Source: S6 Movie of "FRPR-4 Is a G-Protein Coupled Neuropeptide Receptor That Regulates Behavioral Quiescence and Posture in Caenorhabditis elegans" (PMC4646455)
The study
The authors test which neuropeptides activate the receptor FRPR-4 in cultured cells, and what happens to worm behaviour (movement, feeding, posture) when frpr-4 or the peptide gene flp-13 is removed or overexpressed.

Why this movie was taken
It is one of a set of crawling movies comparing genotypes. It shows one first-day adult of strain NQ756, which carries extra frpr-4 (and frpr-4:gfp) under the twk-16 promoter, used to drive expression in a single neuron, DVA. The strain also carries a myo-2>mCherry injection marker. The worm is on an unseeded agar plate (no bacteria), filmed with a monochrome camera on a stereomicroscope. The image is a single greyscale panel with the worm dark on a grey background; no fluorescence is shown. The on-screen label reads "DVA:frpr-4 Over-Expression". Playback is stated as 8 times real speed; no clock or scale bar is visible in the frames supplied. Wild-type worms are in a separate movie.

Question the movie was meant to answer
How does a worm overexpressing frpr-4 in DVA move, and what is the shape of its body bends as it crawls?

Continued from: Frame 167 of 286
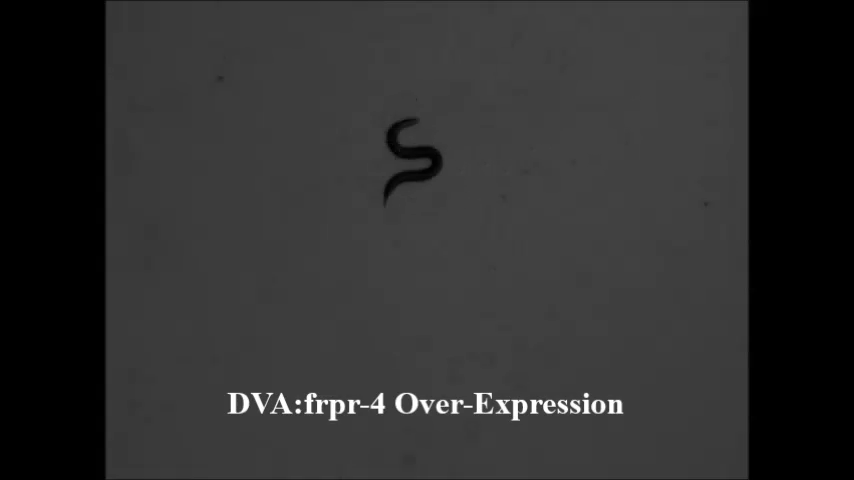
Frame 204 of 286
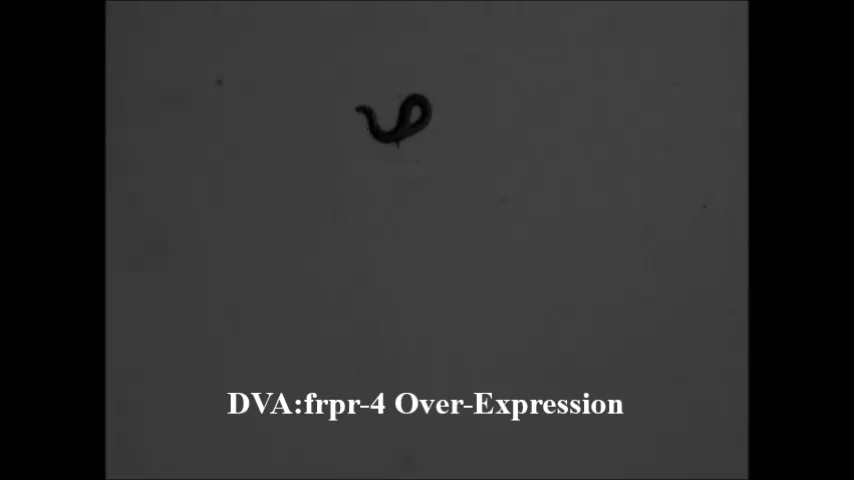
The worm drives one bend past a hairpin into a closed loop: its head runs into its own body near midbody, slides over its edge and keeps going. The nose first swings outward, ending the previous neck bend. Muscle on the opposite side then keeps shortening until, just before contact, the head has turned through about 245°, two-thirds of a circle. As the head clears the body, the neck bends the other way, and the nose is already starting a further switch. The loop barely moves on the agar while the body threads through it, and only the tail tip still projects beyond the contact. Forward relay and grip therefore persist, with no reversal first.

This is the deepest bend so far, on the same side as the earlier hairpins, and it sends the worm on a new heading. It closes like an omega turn. Wild-type worms often make such turns after a reversal, but when foraging they also coil spontaneously, and their coils too are a head-curvature pulse added to a continuing body wave (PMC5030097). Altered DVA signalling probably makes such extreme curvature easier to reach by weakening bend-limiting feedback or strengthening contraction; in other work, excess NLP-12, DVA's peptide, causes deep bends and bouts of coiling (PMC4148232). The continued switching shows that wave generation survives.

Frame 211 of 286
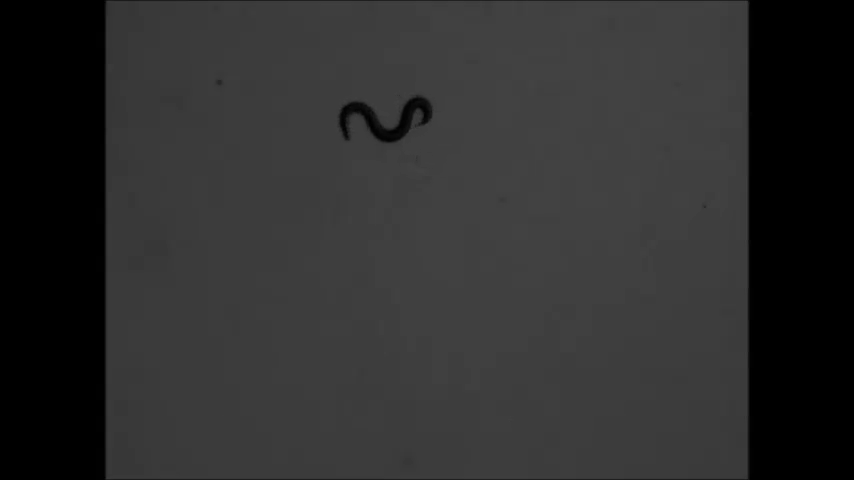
The worm leaves the closed loop by crawling out of it, not by unbending. The tail slides along the body's track until it clears the contact late in the interval, and at the end it is still curled around what remains of the loop. The loop's outer edge and the opposite bend in front of it barely move on the agar, so backward relay and grip hold even through this extreme curvature.

Meanwhile, muscle on the loop's side of the neck keeps shortening. The slight nose curl from frame 204 grows into a bend approaching a half-circle, with the head now pointing back alongside the path. The middle bend, too, is well beyond a quarter-turn.

The loop thus takes its place as one bend in an alternating series. That alone does not separate crawling overshoot from a spontaneous turn, because in wild-type worms the body wave also keeps travelling through omega turns (PMC5030097). The deep bends on either side of it favour a general overshoot. Altered DVA signalling probably lets curvature build too far, while the switching circuit and the relay by B-type motor neurons keep working.

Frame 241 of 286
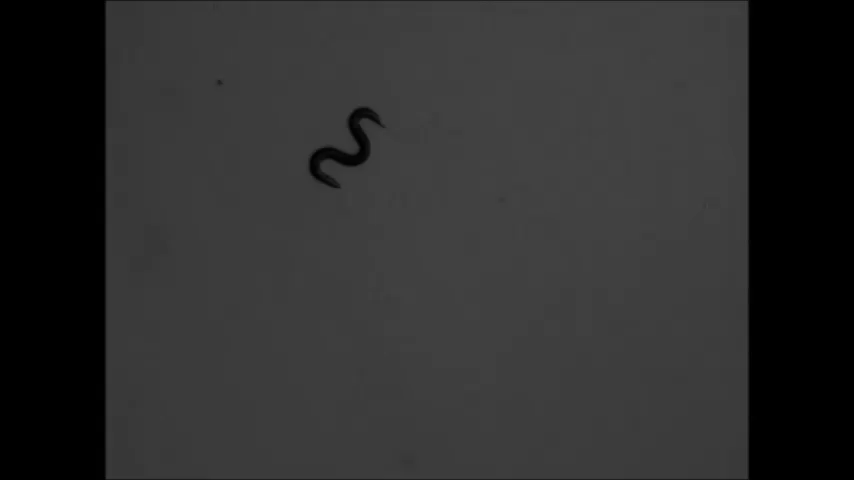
The worm completes about one more full forward cycle, with the loop now left behind and no reversal. The neck bend from frame 211 first deepens into a hairpin of about 215° with the nose tucked toward the midbody. Then the neck muscle switches sides: the head swings out and curls the opposite way, and later switches back into a second near half-circle on the loop's side. The plate is still, so the agar marks show the first hairpin barely drifting as the body threads through it, keeping most of its depth as it reaches the tail. The older bend ahead of the loop opens and cuts inward around the tapering tail.

The intervening bend looks almost a half-circle while the nose is curled, but settles nearer a third of a circle. Bends on the loop's side are therefore deeper, and the course veers that way. This asymmetry is not new: the hook at frame 33 and every hairpin that passed 200° lay on this side, and since that hook the heading has swung round by about a full circle. Altered DVA signalling probably permits overshoot on both sides, while a steering bias, perhaps the ventral bias of deep turns known from other work (PMC5030097), adds this asymmetry. The head still alternates sides, but half-cycles now usually take more frames than the roughly nine seen at the start, so the rhythm persists at a slower pace.

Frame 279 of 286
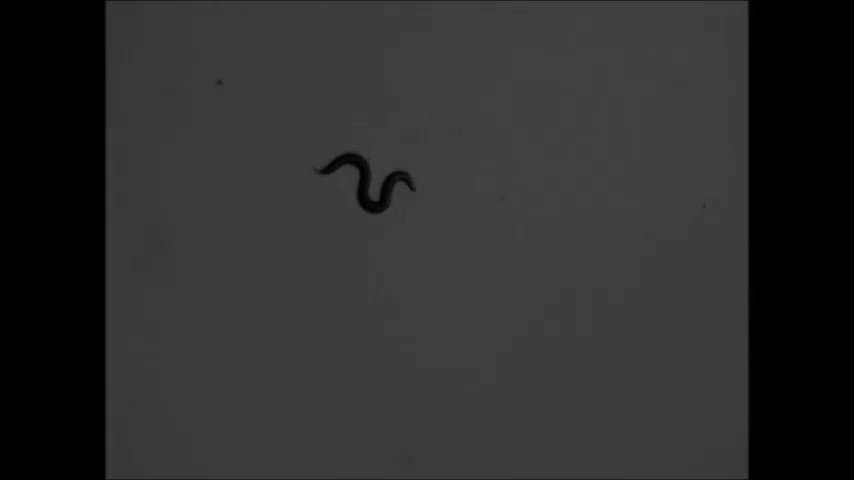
The worm drives its neck bend into a second closed loop, again without reversing, then crawls out of it. The near half-circle at frame 241 was therefore not that bend's final depth. Muscle on the same side keeps shortening until the head meets its own body near midbody, having turned through well over half a circle. The head then passes this contact and bends the opposite way, while the loop's outer edge stays fixed on the agar and the tail threads through it.

Another near half-circle follows on the loop's side, and the head has already switched once more. The bends between are roughly a third of a circle, so the side asymmetry persists and the worm veers away on a new course.

A second loop makes a single chance turn less likely. Extra FRPR-4 in DVA probably makes extreme bending easier to reach, added to a steering bias, while rhythm and backward relay continue. Whether DVA is excited or quieted remains unresolved, and spontaneous turns need the wild-type comparison.

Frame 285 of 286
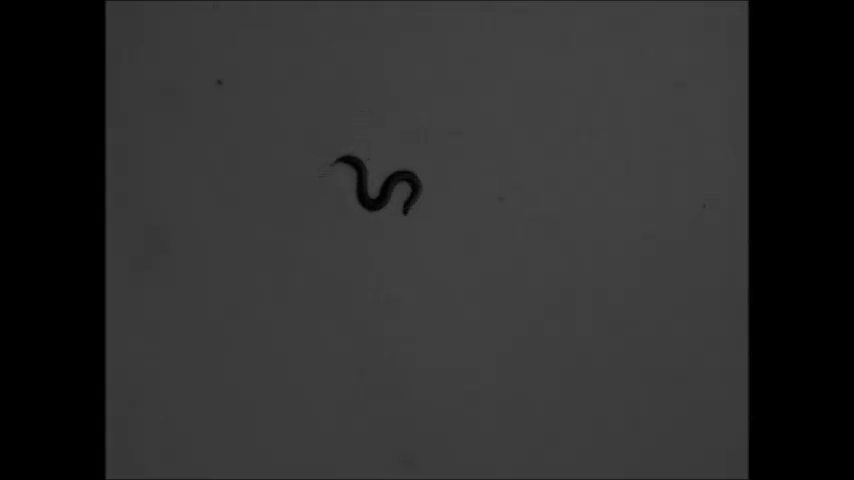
The worm ends the movie still crawling forward, building another deep bend. Muscle on the side opposite the loops shortens steadily behind the head, and the nose, which pointed obliquely outward at frame 279, swings round until it angles back toward midbody. The neck has now turned through about half a circle, without reversing or touching the body. Meanwhile the tail slides forward along the body's track, leaving a faint trace on the still agar, while the midbody bend stays nearly in place but opens somewhat as its front arm slants outward.

The side with shallower bends can thus reach half a circle while the nose is curled, as it did before the first loop, but it still falls short of the hairpins and loops on the other side, so the asymmetry at frame 279 stands as a difference of degree. Overall, this worm keeps alternation, backward relay and forward progress but repeatedly overshoots on both sides, more on one. Extra FRPR-4 in DVA probably disturbs control of bend depth more than wave order. Deep bends and coils also follow excess NLP-12 in other work (PMC4148232), which would fit a more active DVA, but losing DVA's stretch channel deepens bends too, so one animal cannot show whether DVA is excited or quieted.

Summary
This worm crawls by alternating muscle contraction on its two sides. Head motor neurons start each bend, B-type motor neurons probably relay it tailward, and DVA, known from other work to sense stretch, should help limit or strengthen bending. No clock is visible, so times are frame numbers.

The worm moved forward throughout what can be seen, with no reversal. Two deep opposite bends were present at frame 1. A hooked head bend of about 220° at frame 33 was followed by a bend of about 155° on the other side by frame 47. Hairpins recurred around frames 79–82 and 99–113, bends were calmer by frame 144, and a hairpin returned at 153–167. The head closed a loop against its own body at about frame 186, and a second loop closed at about 246. The worm crawled out of both. Another near half-circle formed at frame 285. Bends mostly stayed nearly fixed on the agar while the body threaded through them, though some opened and cut inward. The deepest bends all fell on one side, and the heading swung that way by about one and a quarter turns. Wave order persisted, but its pace slackened: half-cycles took about 9 frames early and usually 12 to 19 later.

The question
The worm crawls forward in an orderly, alternating wave, but its bends are deep and loopy. Bends at midbody typically peak near 160°. In the separate wild-type movie, also on an unseeded plate, they peak near 75°, and that worm's only closed loop followed a reversal. Depth varies here, with shallower bends around frame 144, and deep bends repeatedly change the course.

The movie answers the question clearly for this animal's movement and posture. It answers only partly what extra FRPR-4 does: there is one worm, and neither DVA activity nor peptide release is measured. Companion movies narrow it: a worm with the same DVA overexpression but lacking *flp-13* bends shallowly (about 57° at midbody), and one with *flp-13* restored in ALA shows deep bends and loops again. Deep bending therefore probably needs FLP-13 peptide acting through the extra receptor in DVA. Whether DVA is excited or quieted remains open: in other work, excess NLP-12, DVA's own peptide, deepens bends and causes coiling (PMC4148232), but so does loss of DVA's stretch channel TRP-4 deepen bends (PMC4281349).

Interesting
1. The worm formed closed loops without a visible reversal, then threaded through them as the wave continued (frames 186–211, 246–272). Extreme crawling overshoot may resemble omega turns, although wild-type worms also coil spontaneously and keep their body wave while doing so (PMC5030097). I am fairly sure of the behaviour and unsure of the cause. Test: score reversals and loops in many worms beside wild type, imaging DVA calcium and repeating in *nlp-12* and *trp-4* mutants.

2. Every bend held beyond about 200°, and both loops, lay on one side from frame 33 on, so the worm circled that way. Overshoot on both sides seems to be added to a lasting bias, perhaps the ventral bias of deep turns. I am confident of the asymmetry and unsure which side is ventral. Test: track midline curvature over long runs in many worms, with dorsal and ventral sides identified.

3. The nose opened outward and swung back without ending the neck bend (frames 163–167). Fast head movements may be controlled separately from slow bending. I am moderately sure of the movement, but it was seen clearly once. Test: film at higher magnification while silencing RMD or SMD neurons.

